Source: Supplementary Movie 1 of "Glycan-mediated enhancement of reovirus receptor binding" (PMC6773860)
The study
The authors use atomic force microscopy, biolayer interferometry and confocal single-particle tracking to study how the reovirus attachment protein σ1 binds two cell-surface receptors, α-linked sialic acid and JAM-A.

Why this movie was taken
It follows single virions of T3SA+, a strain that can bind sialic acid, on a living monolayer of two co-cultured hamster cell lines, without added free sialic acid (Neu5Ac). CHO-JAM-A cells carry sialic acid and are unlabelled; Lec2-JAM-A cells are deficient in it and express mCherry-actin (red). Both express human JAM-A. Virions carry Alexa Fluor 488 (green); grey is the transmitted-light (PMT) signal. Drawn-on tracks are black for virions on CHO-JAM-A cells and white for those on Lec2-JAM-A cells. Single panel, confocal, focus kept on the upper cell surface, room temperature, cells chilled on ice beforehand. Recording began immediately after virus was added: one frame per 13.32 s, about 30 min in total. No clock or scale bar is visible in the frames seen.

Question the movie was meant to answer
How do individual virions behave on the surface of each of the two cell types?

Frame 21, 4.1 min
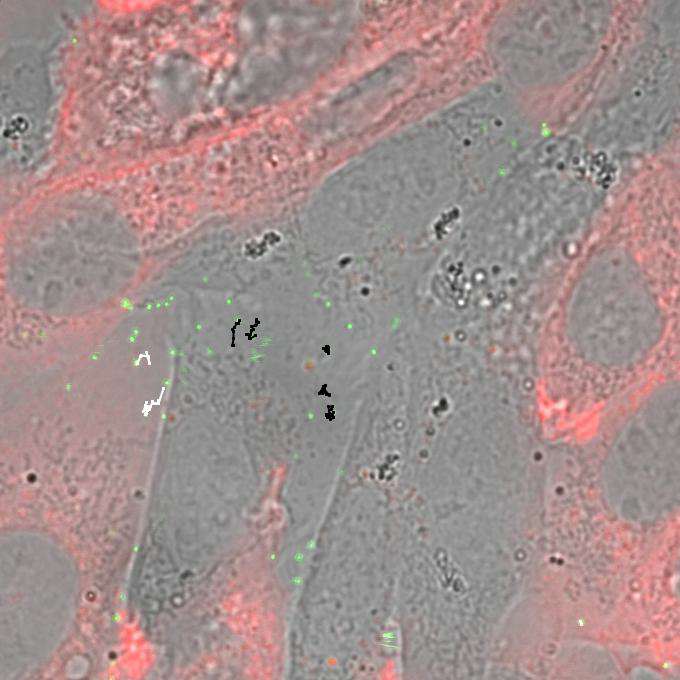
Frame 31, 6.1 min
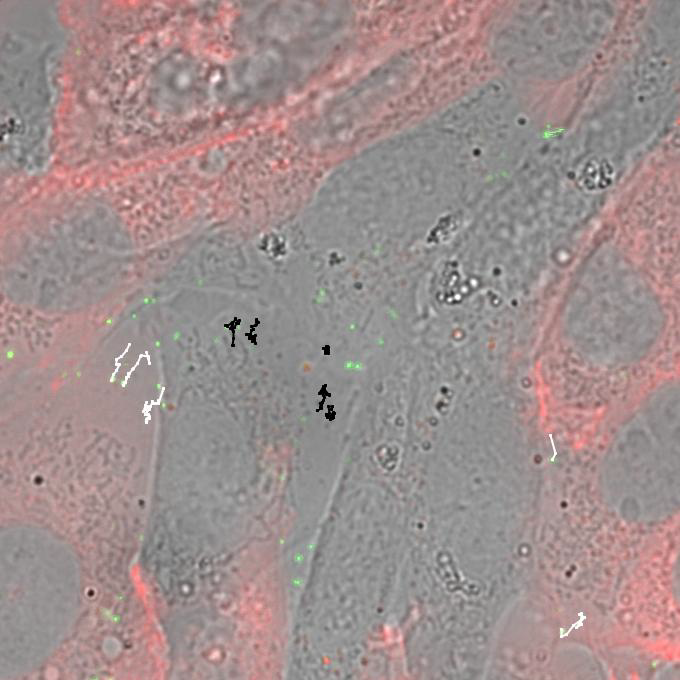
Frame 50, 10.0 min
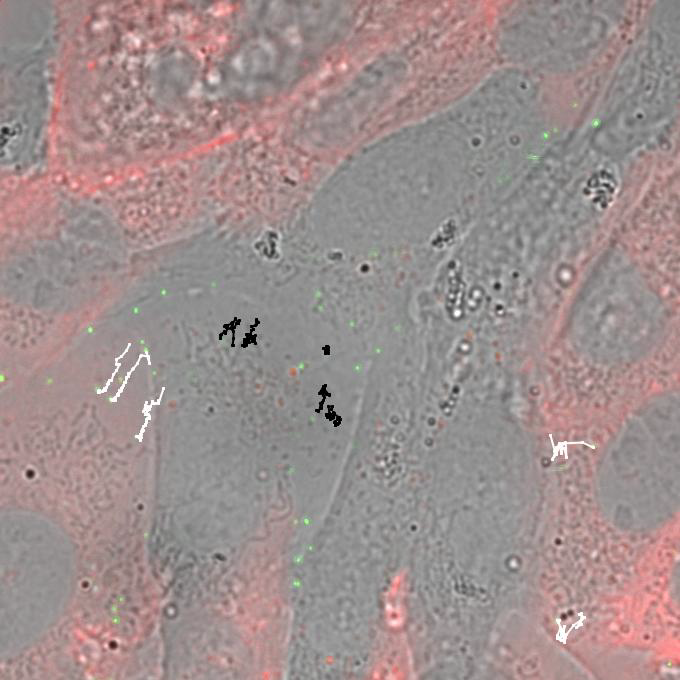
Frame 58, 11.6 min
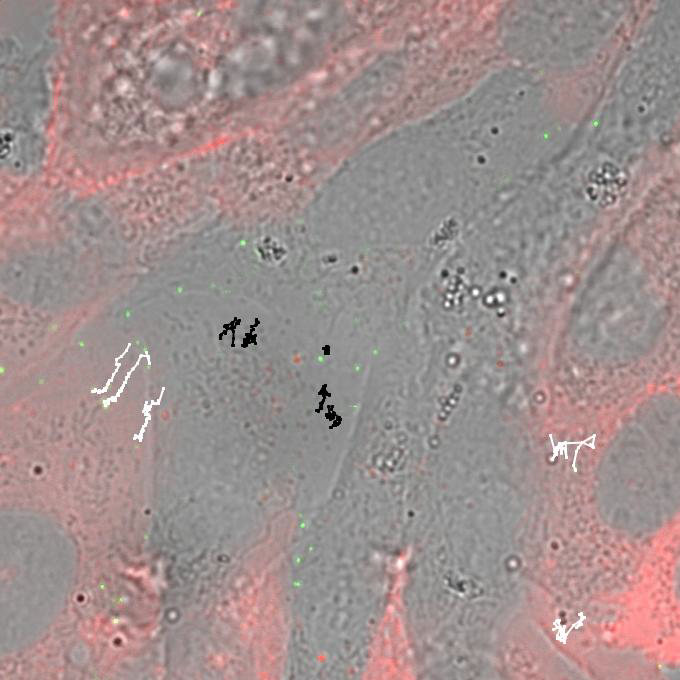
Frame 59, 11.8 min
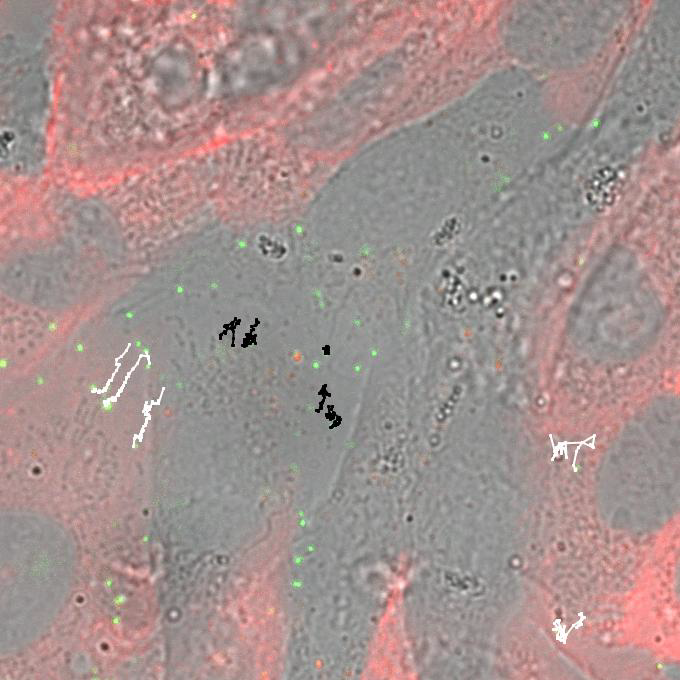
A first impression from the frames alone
Neighbouring virions on a sialic acid-deficient cell travel inward together on nearly parallel paths. Seen: the two upper white tracks lengthen in the same direction between about 4 and 10 min. The older track creeps the same way and a nearby bright spot shifts similarly, while a deeper granule does not. Established: some other viruses drift with actin flow when their receptors couple to it (PMC2777510). Inference: JAM-A-bound reovirus is carried by moving cortex or retracting membrane. If so, part of the greater mobility on Lec2-JAM-A cells is transport by the cell rather than looser binding, which bears directly on how the track comparison is read.

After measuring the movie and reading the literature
Some reoviruses drift inward together at cell edges
At the thin margins of cells lacking sialic acid, 7 of 11 tracked reovirus particles tested in three movies moved steadily inward, often side by side, which suggests that the cell carries them, although the cause was not tested and the source paper calls the movement diffusion.

What was not tested comes first. No inhibitor, receptor mutant or surface marker is available, and actin flow could not be read from the compressed red channel. The movement is seen; its cause is inferred.

At the upper margin of the left Lec2-JAM-A cell, three of the movie's five drawn Lec2 virions move inward on similar headings, covering 51, 61 and 53 px by frame 60. Their MSD exponents are 1.2-1.45, against 0.59-0.95 for the five CHO tracks. Still spots shift by only about 3 px. V1 slows from 4.6 to 0.16 px per frame, and both upper virions stop near where granular cytoplasm begins. The first reader's observation holds.

It has limits. The upper pair shares a steady drift but no step-by-step synchrony that a 1 px shared jitter would have revealed. Of 19 automatic track pieces in the area, 10 go inward, 5 the other way and 4 hardly move. A deep granule moves up, while one near the border shifts down.

In Movies 3 and 4, one pair each of T3SA- virions on Lec2 lamellae also moves inward in parallel. The Movie 3 pair is only weakly directed, and a later virion on the Movie 4 lamella runs outward. Movie 2 has no suitable pair, and none of its three measured Lec2 tracks is directed. Over Movies 1, 3 and 4, 7 of 11 Lec2 tracks drift inward, against 2 of 9 CHO tracks. The axes were chosen after viewing.

Transport by the cell surface fits best. Retrograde cortical flow would slow inward as seen. Border retraction is a serious partner: the fringe moves 18-24 px left from frame 24 to 58, about as far as V2 does in that time. It does not explain V2's earlier motion or the downward component. Internalised virions are not strictly excluded.

For the paper's comparison, removing slow trends brings the three border tracks down to CHO level (about 3.1 against 3.3 px per 4 frames). All five Lec2 tracks together stay higher (5.5), so drift is part of the difference, not all of it.

The paper draws these tracks in Fig. 8c and Supplementary Fig. 9 and calls them diffusion; the passages read give no direction or drift correction. Retrograde drift is well established for papillomavirus and other viruses, and a 2009 review lists reovirus only as confined. This is a likely new case of a known behaviour and a caution about one comparison.

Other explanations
1. Border retraction, or the CHO cell spreading over the margin, without actin coupling: about 25%. For: the fringe moves left with the virions and its corner shifts along their axis. Against: V2 moved before the fringe did; the downward component; V3 moves 22 px left and 48 down where the fringe moves under 10.
2. Stage or whole-cell drift: under 3%. Still spots shift about 2.7 px. Movie 4 drifts by about (+2,+4) px over the pair's frames, small beside 62 px.
3. Chance alignment plus the authors' selection of tracks: about 7%. For: few tracks, post hoc axes, mixed automatic tracks, weak exponents in Movie 3. Against: agreement in three movies.
4. Virions already inside and moved along the cytoskeleton: about 10%. Cells were pre-chilled and focus was kept on the upper surface, but 30 min at room temperature with no surface marker cannot exclude it.
5. Looser binding on Lec2 cells as the whole explanation: does not give a common heading, so unlikely for V1-V3; it remains open for the undirected Lec2 tracks.

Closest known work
PMC2518865 (opened), nearest: papillomavirus 16 carried inward on actin-rich protrusions at 2.2 um/min, particles on one protrusion at the same speed, stopped by blebbistatin and cytochalasin D. Same: co-moving inward virions at a similar speed. Different: virus, receptor, filopodia rather than broad margins, and there the mechanism was tested.
PMC2777510 (opened): review; drifts by coupling of receptors to retrograde actin flow in many viruses, including adenovirus. Its table lists reovirus (JAM-A, beta1 integrin) only as "confinement".
PMC6256031 (opened): an aquareovirus moves slowly and directedly in the actin-rich periphery (0.06 um/s), described as already internalised.
PMC8041799 (opened): reovirus and beta1 integrin; no surface tracking in the passages matching the search words.
PMC2535565 (abstract opening only): fast lamellipodium and slow lamellum flow.
Left as new: the inward co-drift of mammalian reovirus on the margins of sialic acid-deficient cells, seen in three movies, cause untested.

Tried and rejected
MCherry flow: not measurable, because block-wise colour compression and burned-in tracks dominate. A curved edge in the red kymograph was rejected as probably made by the drawn track. Plain spot following lost V1 and V3 to neighbours, so positions were tied to drawn tips. Step synchrony of V1-V2: not found. It was also not found for the Movie 3 and 4 pairs (residual correlation at lag 3: -0.15, -0.02). V2-V3 and V1-V3 had too few shared steps (4-12) to use. Full-frame registration is pulled to zero by static drawn tracks, so still spots were used.

